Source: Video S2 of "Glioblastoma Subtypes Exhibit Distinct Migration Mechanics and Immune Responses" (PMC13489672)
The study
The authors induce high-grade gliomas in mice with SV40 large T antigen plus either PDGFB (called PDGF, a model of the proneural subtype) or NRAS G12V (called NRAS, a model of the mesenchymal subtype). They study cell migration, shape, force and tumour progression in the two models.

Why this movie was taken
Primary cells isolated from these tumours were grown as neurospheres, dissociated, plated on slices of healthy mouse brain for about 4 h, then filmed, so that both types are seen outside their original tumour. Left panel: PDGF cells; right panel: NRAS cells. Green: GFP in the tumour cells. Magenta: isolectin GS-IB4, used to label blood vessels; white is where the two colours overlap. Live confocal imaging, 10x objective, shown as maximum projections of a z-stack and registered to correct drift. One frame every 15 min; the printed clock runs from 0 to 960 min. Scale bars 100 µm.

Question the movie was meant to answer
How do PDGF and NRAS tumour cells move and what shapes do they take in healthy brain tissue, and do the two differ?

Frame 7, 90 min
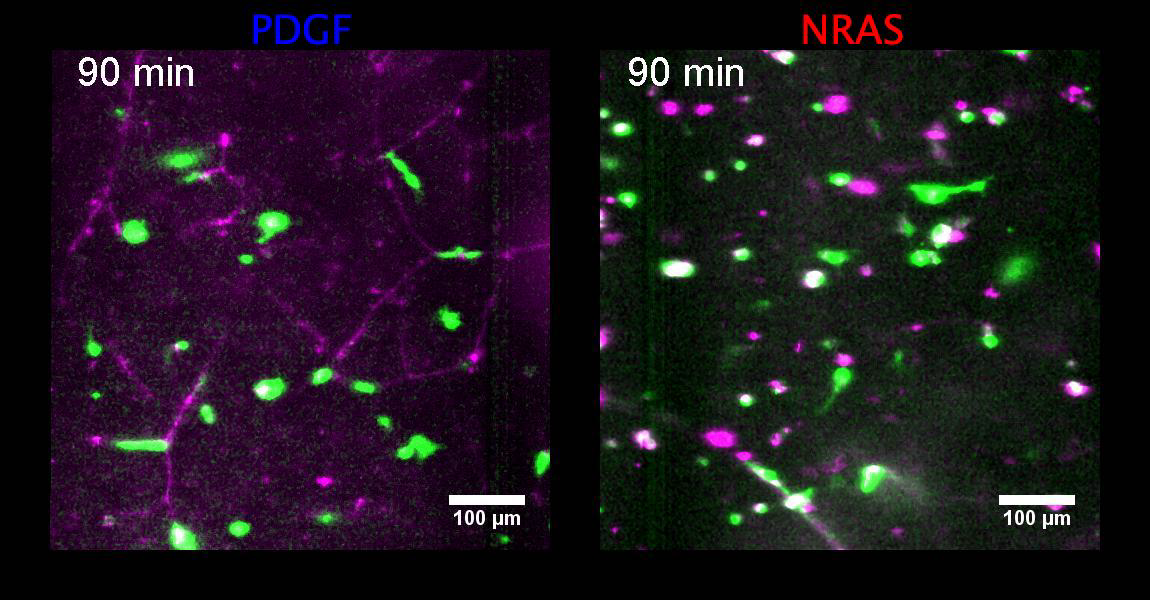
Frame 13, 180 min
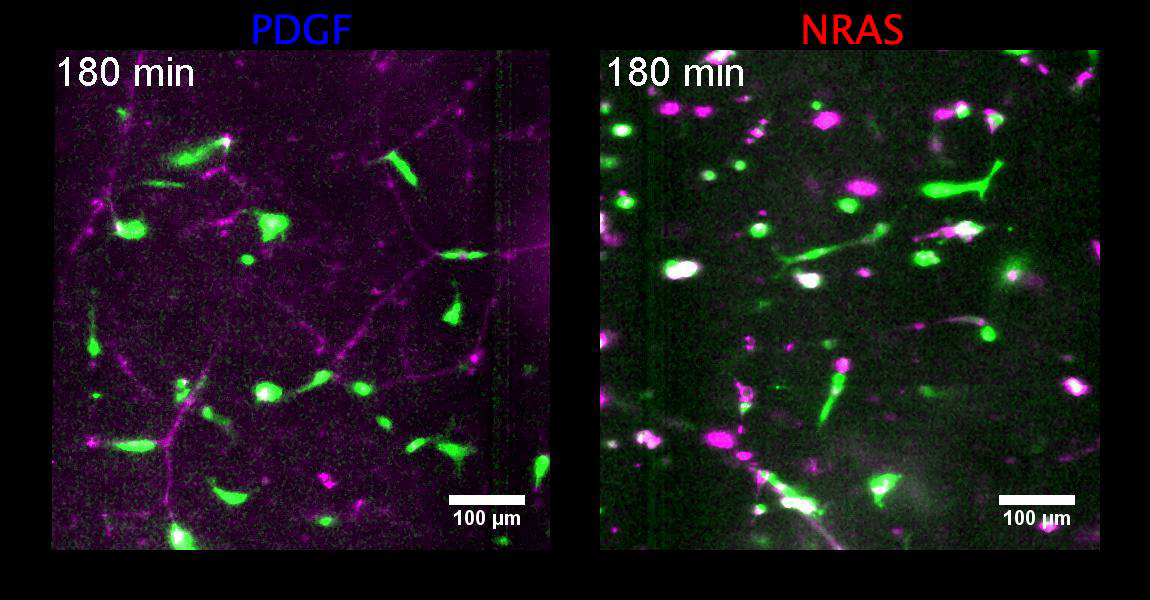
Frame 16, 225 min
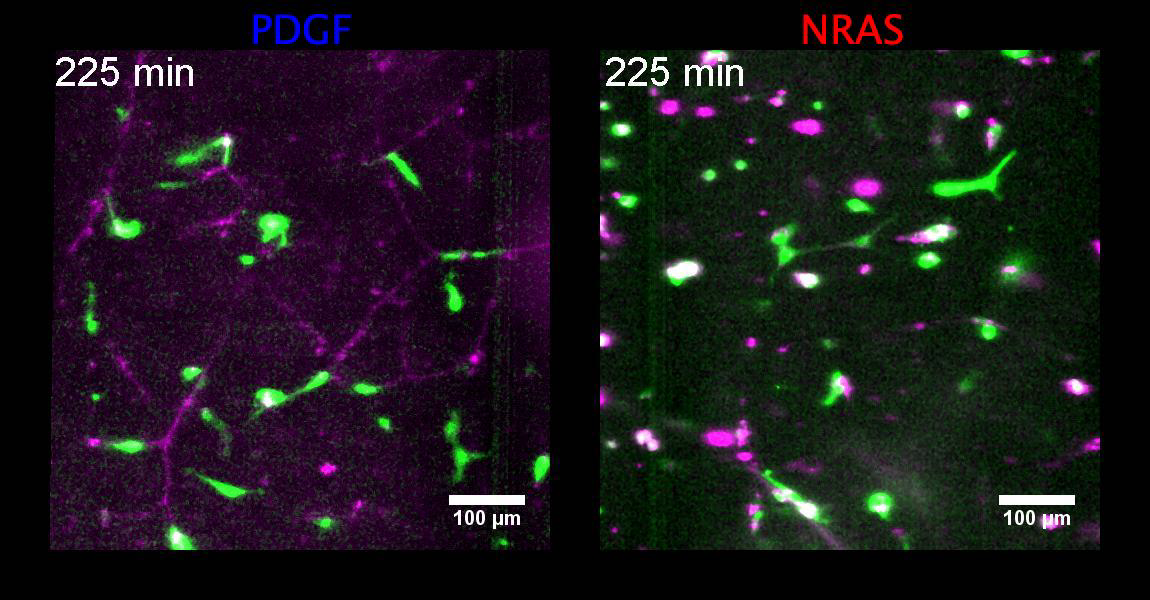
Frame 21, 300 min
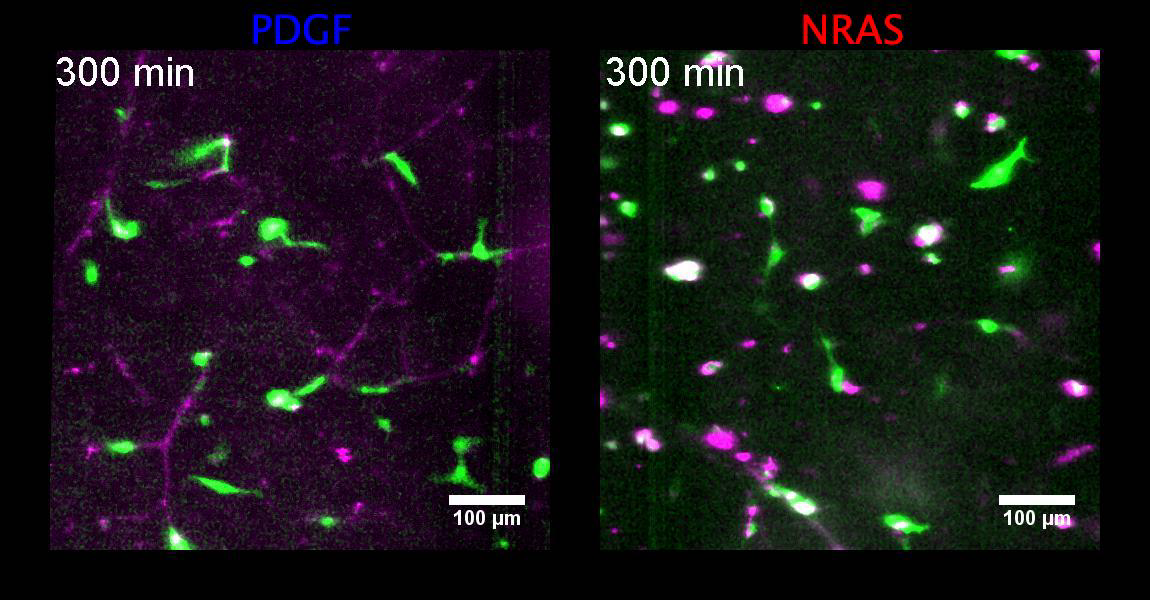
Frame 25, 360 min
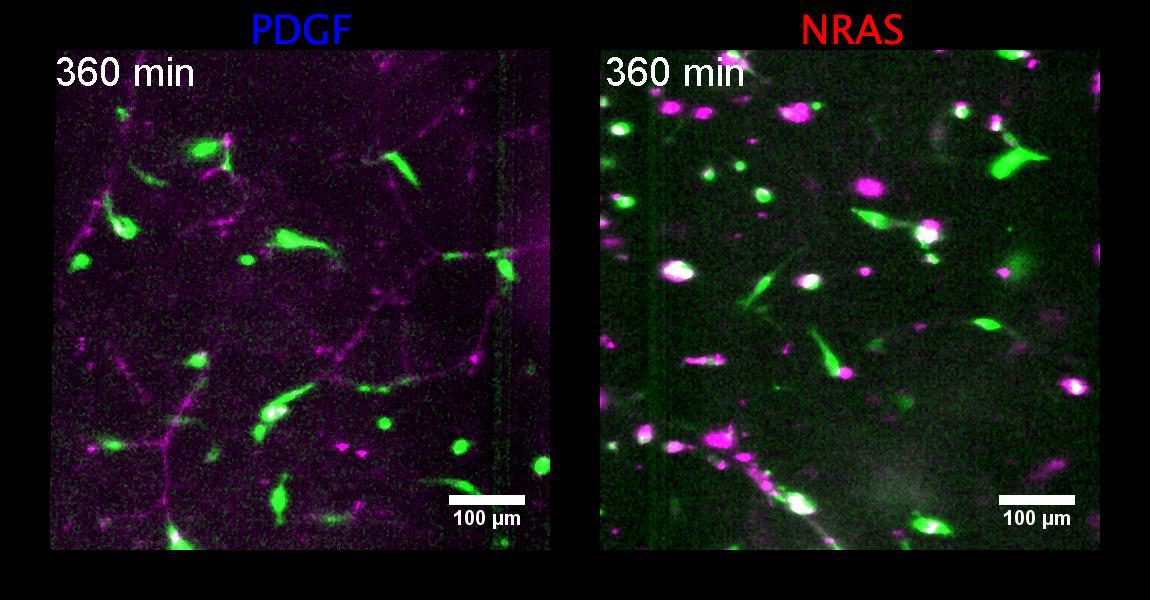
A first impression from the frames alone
The isolectin-positive partner sits opposite the tumour cell's process, and polarity reverses when it changes ends. Frames show: at 75-180 min the isolectin-positive body caps the upper end of this NRAS cell while its process points down. At about 210-240 min the body passes to the lower end, and by 270-300 min the cell has a new process pointing up. At about 420-465 min the body moves back toward the process side, and the process shortens and is gone by about 510 min. Inference: contact with a microglia- or macrophage-like cell may set the tumour cell's rear (local RhoA activation or contact repulsion), or the partner may follow the retracting end. The notes describe the retractions but not this pole-to-pole coupling. It is one cell with two switches, so coincidence is possible.

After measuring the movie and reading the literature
Tumour cell's arm points away from attached neighbour
One mouse brain-tumour cell kept a lectin-labelled neighbour, possibly a microglia or macrophage, beside it for at least 11 hours and both of its two long arms grew on the far side from it, but only one of the neighbour's three moves was followed by a new arm, and whether the neighbour had any influence is untested.

The first reader saw real events, in one cell. Any influence of the partner on polarity is untested, and the tests that could be run came out mixed or against it.

In the NRAS slice one GFP tumour cell has a small isolectin-positive body beside it from the first frame, adjacent in every frame I tracked (1-45). Isolectin B4 marks vessels here but also labels microglia and macrophages (established knowledge). The body is compact, motile and off any visible vessel, so a microglia- or macrophage-like cell is likely; that is inference.

With the partner on the upper end, a process of about 65 µm points down, almost exactly opposite. Later the partner lies at the lower right and a new process of about 50 µm points up, about 150° away. Both processes, 2 of 2, formed opposite the partner.

The order of events does not support a simple rule. In the first move the process loses nearly half its length between 180 and 195 min while the contact angle stays at 75°; the partner swings round at 225-240 min, although its centre shifts slightly during the collapse. In the second the partner moves onto the process side at 435 min and the process shrinks over the next 75 min, sharing a side with it (21-44°) for about an hour. Retraction thus came first in 1 of 2. In a third move, not reported by the first reader, the partner is back at the lower pole by 540 min and remains for two hours, yet no process grows on the free side. A new process followed a change to the opposite end in 1 of 2.

Of 21 frames with a long process, 16 are opposite, 4 same-side and 1 between, but shifting the partner track in time does as well in 16% of shifts. The match is best with partner position an hour earlier; only two episodes support that.

Other pairs point both ways. One NRAS cell sends a process towards an isolectin-positive, GFP-positive cell and its body moves to it; a PDGF cell points towards an isolectin body for over two hours. Opposite cases also occur, in an NRAS cell on the vessel and in S1 and S3. None was tracked for switching.

Later a second isolectin-positive body overlaps the pair, which suggests inspection or engulfment, not proven death.

The source passages I read use isolectin as a vessel stain and do not discuss these contacts; Fig. S4 plots motility and shape; the Fig. 4 image was unavailable. Contact-driven retraction and repolarisation between unlike cells is known. This is one suggestive, uncontrolled instance.

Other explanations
1. Contact repulsion / partner sets the rear (about 0.15). For: process 2 timing; loss after move 2; opposite geometry at formation 2 of 2; other opposite geometries listed below. Against: move 1 order; nothing after move 3; an NRAS cell near (875,220) extends a process towards a GFP/IB4 double-positive cell (frames 22-28) and its body then moves to it (8-28° in 7 of 8 detections, frames 24-31); a PDGF cell near (123,227) points 5-25° towards an IB4 body in all 10 detections, frames 22-32, which may be vessel.
2. Partner follows the retracting or vacated end (about 0.15). For: move 1. Against: in move 2 the partner moves first, by 30-75 min.
3. Geometry or depth effect (about 0.1 as main cause of the apparent switches). For: maximum projection, about 10 µm z-step in the ex vivo protocol, called similar here; the partner may lie above or below. Against: a continuous track with abutting masks over 45 frames.
4. Phagocytic surveillance (about 0.1 for the polarity changes). For: a second IB4+ body with green speckles crosses to the cell at frames 44-48 and overlaps it to frame 65. Against: GFP stays bright; no death marker.
Headings overlap and do not sum to one. Other opposite cases found by the scans, untracked: an NRAS cell on the vessel near (798,504), 167-179° to one body in many frames but 1-17° to others; a PDGF cell near (160,511), 168-172°, 2 frames; S3 GBM44 on a vessel, 134-173°; S3 GBM85 near (897,140), about 133°; S3 GBM39 near (672,692), 140°; S1 NRAS near (961,286), 156-177°.

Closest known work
Nearest opened: PMC6589087 (passages): heterotypic contact inhibition of locomotion; fibrosarcoma cells touching epithelial cells retract the leading edge before forming a new protrusion, through EphB2/ERK. Same: contact with another cell type, and retract-then-reprotrude order. Differs: 2D culture, cells separate, many collisions and knockdowns, not brain. Left as new here: only a description of one glioma cell in a brain slice with a partner that stays attached and changes ends.
PMC5482063 (abstract only): osteoclast contact or local Plexin-B1 activation in osteoblasts gives local retraction and distal protrusion. Differs: bone cells.
PMC5129016 (passages): macrophage contact induces Notch1/MenaINV invadopodia in breast tumour cells; it cites Roh-Johnson 2014 (PMC3962803, not opened) on macrophage contact and RhoA. Differs: invadopodia and intravasation, no pole-to-pole tracking.
PMC3932518 (passages): CD11c+ cells apposed to glioblastoma cell bodies in vivo, imaged daily. Differs: no polarity readout.
PMC6818150 (passages): U251 cells in mouse brain slices with the same IB4 label, used for vessels; no passage on microglia or macrophages was returned.

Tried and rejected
Two scripts failed on a missing module. Automated pair scans pick up scale bars (NRAS 1003,499; S3 685,751; 1069,364), vessels and repeated frames of the same cell, so raw totals are not used as statistics; named cases are listed on both sides. The gap measure partly follows from how the masks are defined. The zero-lag association does not beat the time-shift null, and the 60-min lag optimum rests on two episodes. My first draft said other S3 contacts were never opposite; the scan contradicts that and it is corrected. No other pair was tracked for switching.

